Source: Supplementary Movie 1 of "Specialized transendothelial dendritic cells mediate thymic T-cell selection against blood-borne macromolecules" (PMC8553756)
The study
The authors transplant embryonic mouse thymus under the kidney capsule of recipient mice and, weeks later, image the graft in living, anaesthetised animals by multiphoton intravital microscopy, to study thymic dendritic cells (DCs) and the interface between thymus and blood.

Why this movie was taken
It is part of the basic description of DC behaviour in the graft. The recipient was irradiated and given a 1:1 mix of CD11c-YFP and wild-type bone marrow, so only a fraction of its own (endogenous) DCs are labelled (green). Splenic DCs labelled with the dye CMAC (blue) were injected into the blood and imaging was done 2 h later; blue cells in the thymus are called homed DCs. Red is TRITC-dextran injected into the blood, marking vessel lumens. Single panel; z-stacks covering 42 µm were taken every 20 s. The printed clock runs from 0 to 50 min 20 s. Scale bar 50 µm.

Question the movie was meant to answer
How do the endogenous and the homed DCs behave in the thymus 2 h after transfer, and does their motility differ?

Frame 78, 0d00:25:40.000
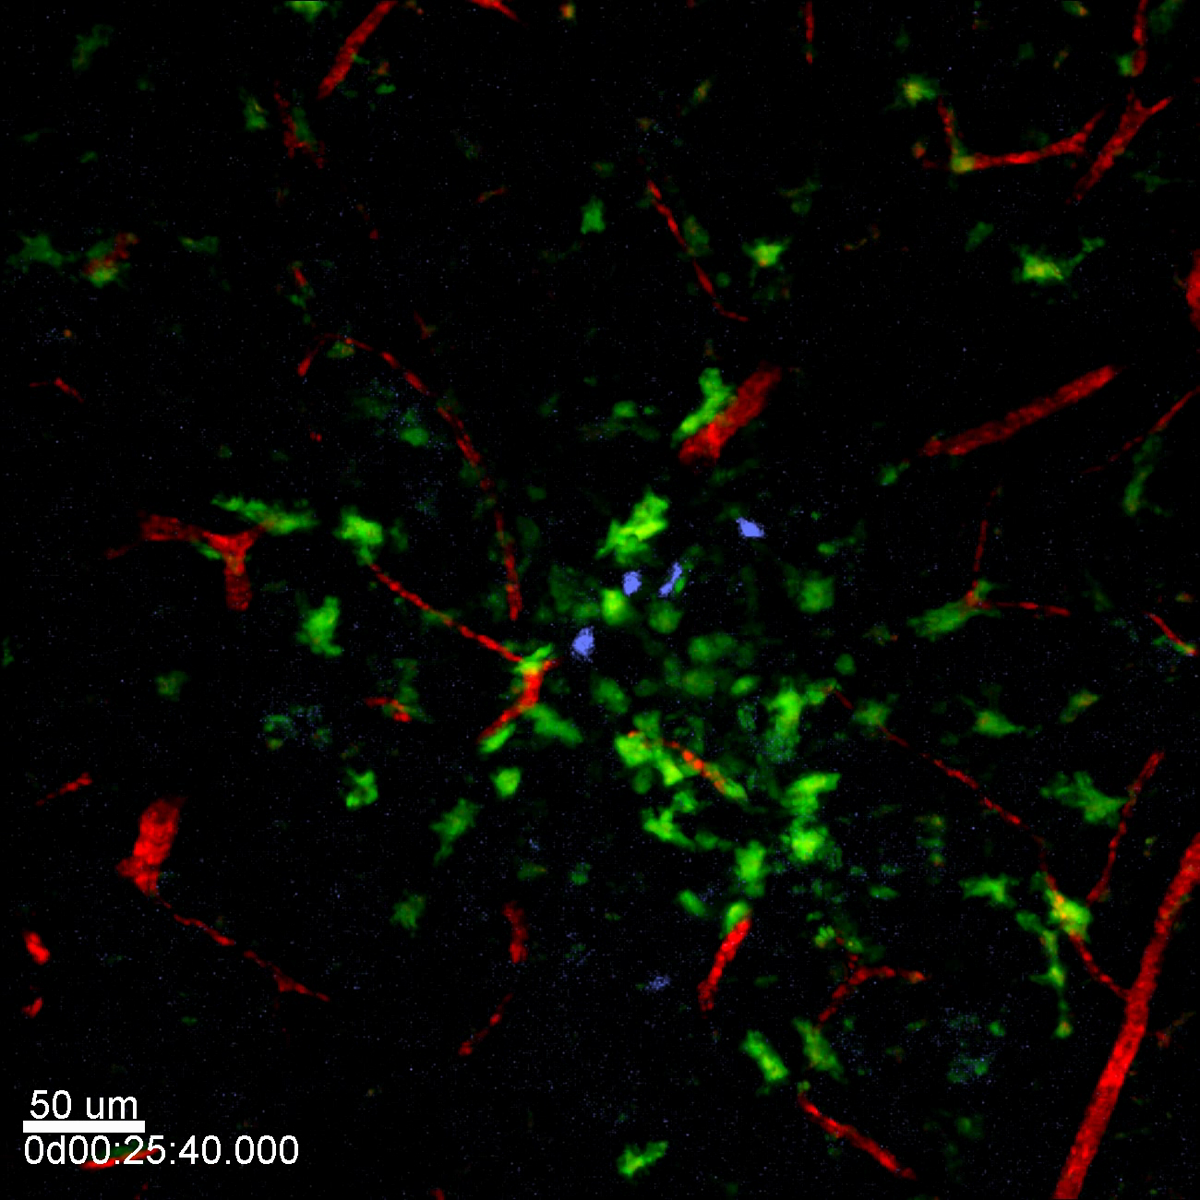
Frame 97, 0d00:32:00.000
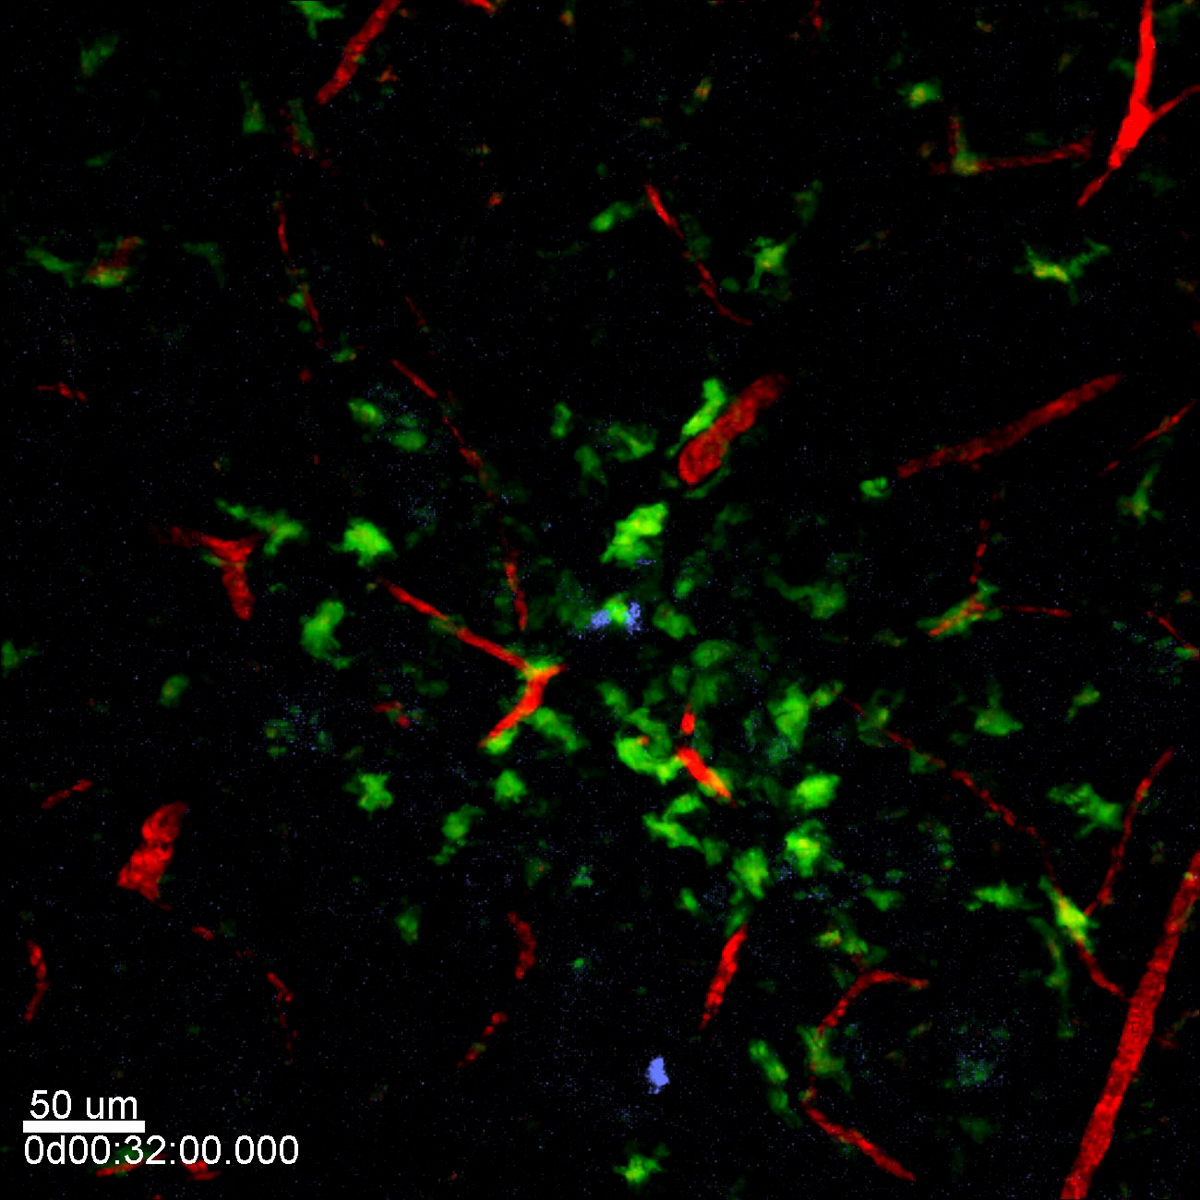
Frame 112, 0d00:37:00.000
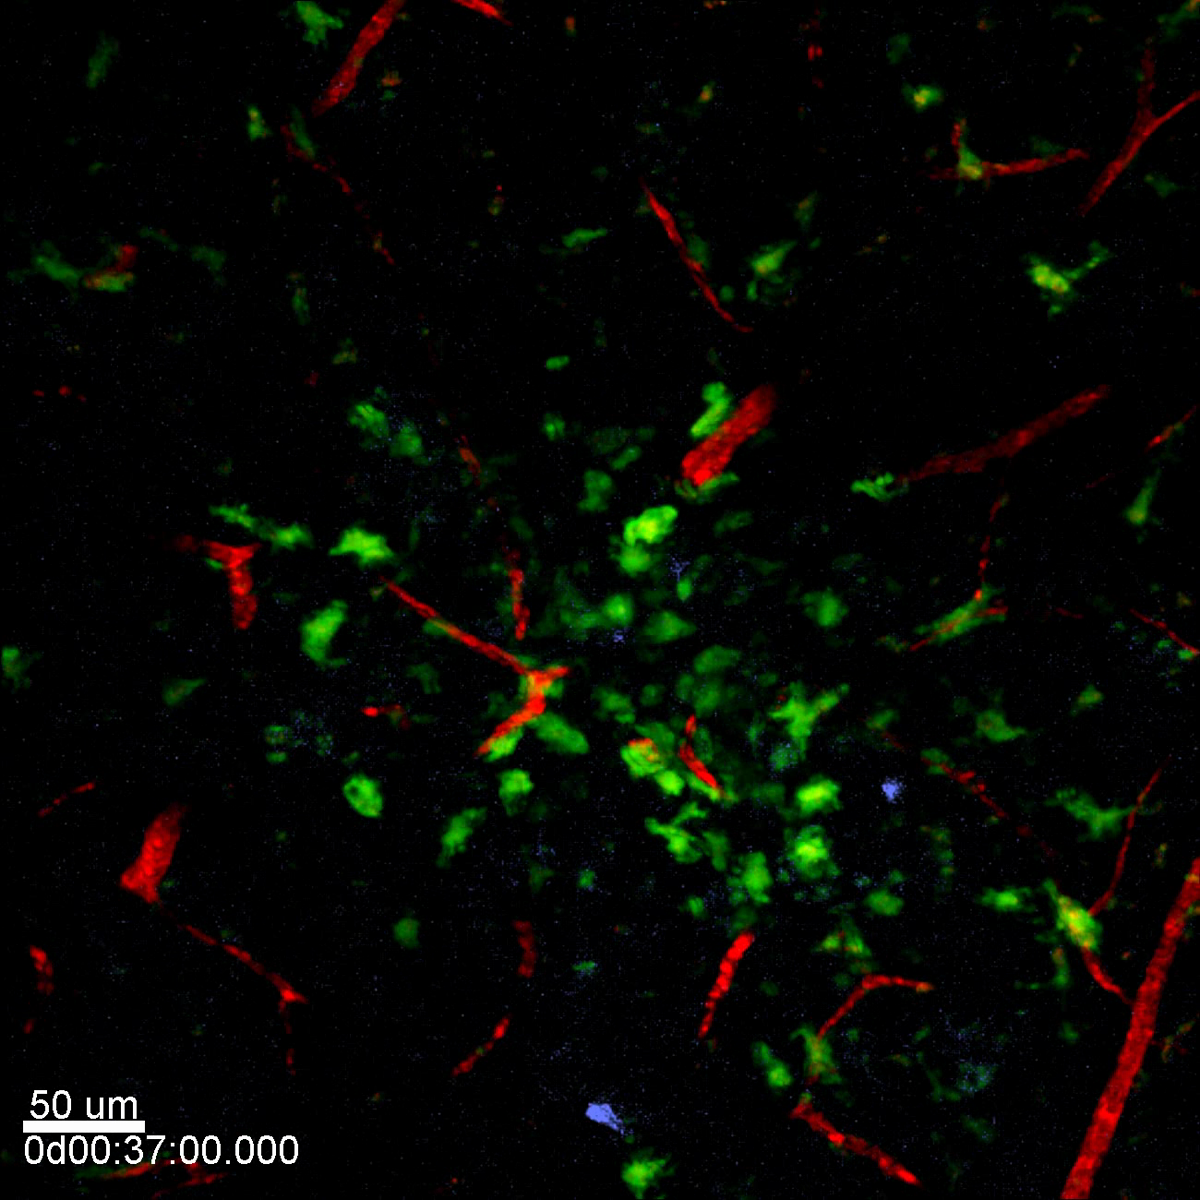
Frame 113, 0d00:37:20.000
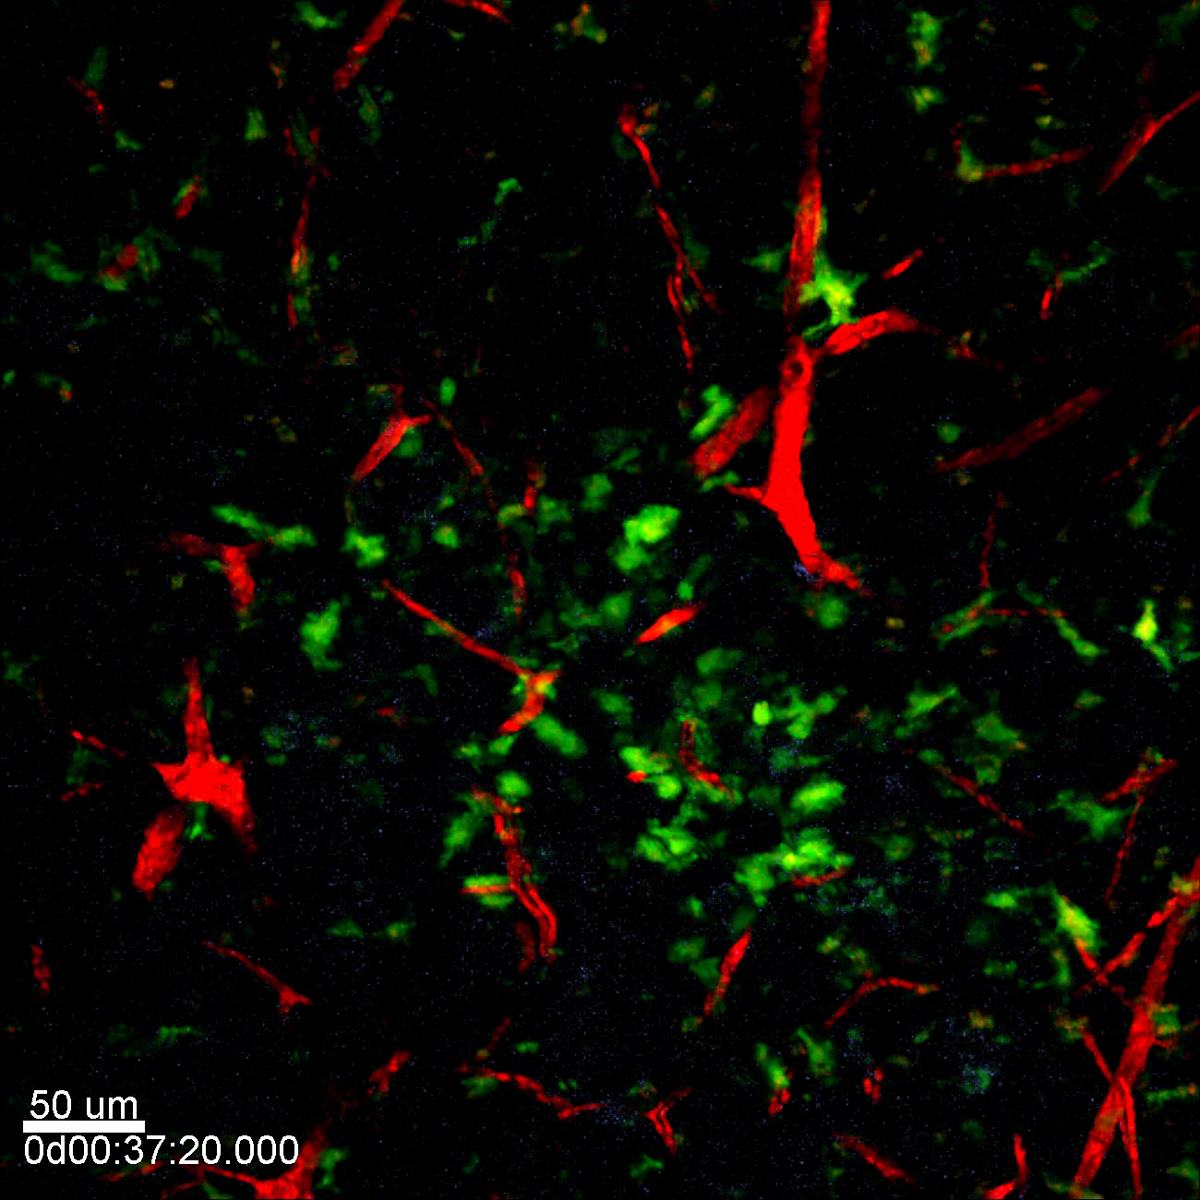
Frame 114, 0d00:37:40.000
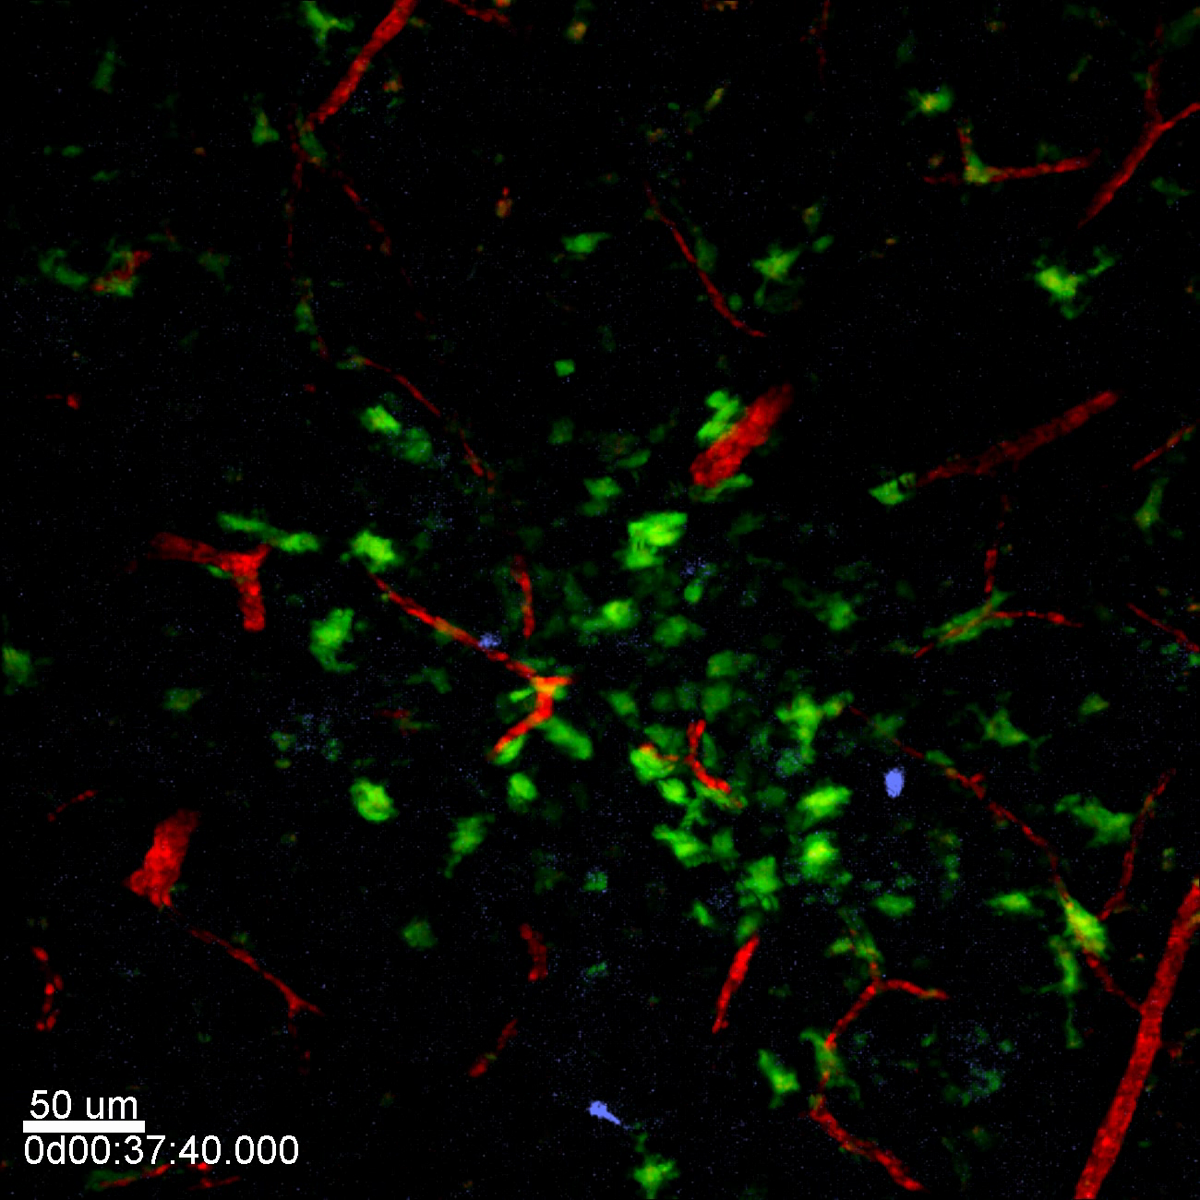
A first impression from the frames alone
An endogenous DC or its process takes up a place on a perfused capillary fork and keeps it. At the start no YFP caps the fork. From about 20 min a slender YFP body approaches, touches and caps it. YFP signal then overlaps dextran there until the end while its shape keeps changing. A thin YFP strand bridging the fork and the bright YFP cell area is already suggested around 10-13 min, so the site may be probed before it is occupied. In other work some thymic DCs sit across the endothelium and sample blood. This may be the taking-up of such a position in real time, in a population that otherwise hardly travels. The overlap in projection does not show wall penetration or uptake.

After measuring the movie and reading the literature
Thymic dendritic cell rocks across a capillary fork
In a living thymus graft, one immune sentinel (dendritic) cell appears to arrive at a small blood vessel fork and then, instead of settling, shifts from one side of the vessel to the other and back, as seen in a flattened view that cannot prove it touches or enters the vessel.

What cannot be tested comes first. The movie is a projection without z-planes or a vessel-wall label, so contact, penetration and blood sampling are open. The claim rests on one apparent cell at one fork.

The first reader saw a YFP-labelled dendritic cell take a capillary fork and keep it. The arrival is real; the keeping is not. After registration on the fork, green over its cap is 19-28 during the first 20 min. It rises from about f67 and reaches 131 by f88-90, while a slender body comes in from the upper right. From f100 the body slides right and cap green returns to baseline (29 at f106-108). It straddles the vessel at f111-115, lies mainly on the left at f116-124, and covers the cap again at f125-145, with lower overlap at the end. The centroid covers about 20 µm across a stem about 6 µm wide, while two neighbouring YFP cells have SD 0.5-1.1 µm; the median step is only about twice theirs. Drift, bleed and display scaling do not explain this. Frame 113, within the first crossing, is displaced; the return crossing has no such frame.

The best reading is a DC that reached a capillary and moves around it (about 60%). Dextran at the cap shows no gross filling defect (ratio 1.00 with the cell on, 1.03 off, but 0.93 at the end and 0.95 with the cap bare early). Red is near saturation, so a thin luminal process is neither shown nor excluded. Passing above or below without contact, and replacement of one cell by another (two pieces at f71-74, unequal areas), are serious rivals.

Movie 2 gives a second arrival: a YFP DC withdraws a process and later lies along the capillary, median distance 38-71 px falling to about 4 px, with depth-related drop-outs. Movie 3 shows YFP staying on a junction for about 20 min. Rocking was seen in neither. A patch survey missed the known cap event, so it gives no frequency.

The source paper reports that about a quarter of thymic DCs are perivascular and proposes that DCs meeting a capillary become stationary, for days. A reviewer asked for kinetics and lifetimes, and the authors answered that in vivo resolution was insufficient. A 2025 review raises a transient perivascular state as a possibility. Mast cells are known to probe vessels. This is therefore a new live example of known vessel association. It questions 'stationary' for one cell of unknown subset and shows neither transendothelial placement nor sampling. Raw z-stacks would decide.

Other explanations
1) A DC passing above or below the fork in z without touching it (about 20%). For: projection over 42 µm, no z-planes. Against: repeated return to the same few micrometres, arms on both sides at f111-115 and f125-129.
2) Two or more YFP cells taking turns (about 15%). For: two pieces at f71-74, a dim YFP band above the fork throughout, unequal areas, the f113 break. Against: near-continuous passage right-to-left in f109-118 and left-to-cap in f119-130.
3) Stable placement of a transendothelial DC, as the first reader proposed (about 3% in the strict form). Against: cap green back to baseline at f106-108.
4) Depth drift or display artefact (about 1%). Against: near-static neighbours, red at the fork kept.
5) Bleed of TRITC into green (<1%): bare vessel green is low.

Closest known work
Nearest: PMC8553756 (opened, source). Same: DCs beside thymic microvessels, live. Differs: position treated as stationary; no arrival or side-to-side movement found. What is left as new is one live example of a vessel-associated thymic DC that arrives and changes sides.
PMC12626115 (opened at passages): review suggesting perivascular/transendothelial location may be a transient migratory state of CX3CR1+ tDCs; a possibility, no live imaging in the passages.
PMC12560858 (opened at passages): identifies TE-DCs as tDCs by i.v. labelling and sections; no live dynamics in the passages.
PMC4366375 (opened at passages): live trachea, mast cells with protrusions into vessels and little migration; other cell and organ. It cites Cheng 2013 on skin mast cells probing vessels; PMC3576928 could not be opened.
PMC12882814 (opened at passages): tumour CCR7+ DCs keep a perivascular location under intravital imaging; other tissue.
PMC6525199 (abstract only) and PMC12675291 (abstract only): thymic APC imaging; skin capillary-associated macrophages.

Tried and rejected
Whole-frame registration alone (replaced by fork template tracking). Lumen exclusion from red cap/stem: null and weak because red is near saturation. Survey of 71 candidate vessel patches: of 8 starting at green >=140, the 4 with vessel signal in >=85% of frames all stayed at >=132 for 50 min; the other 4 lost the vessel signal. A few other patches gained or lost weaker YFP (e.g. 2 to 66 near y948 x525; 5 to 45 to 6 near y579 x470; 45 to 2 near y881 x762); these were not inspected. The fork patch locked on the stem and missed the cap event, so the survey failed its own positive control: it gives no frequency and does not show that the event is rare or common. 'Probing' strand at 10-13 min: no rise in cap green. Movie 2 distance track is affected by vessel drop-out.

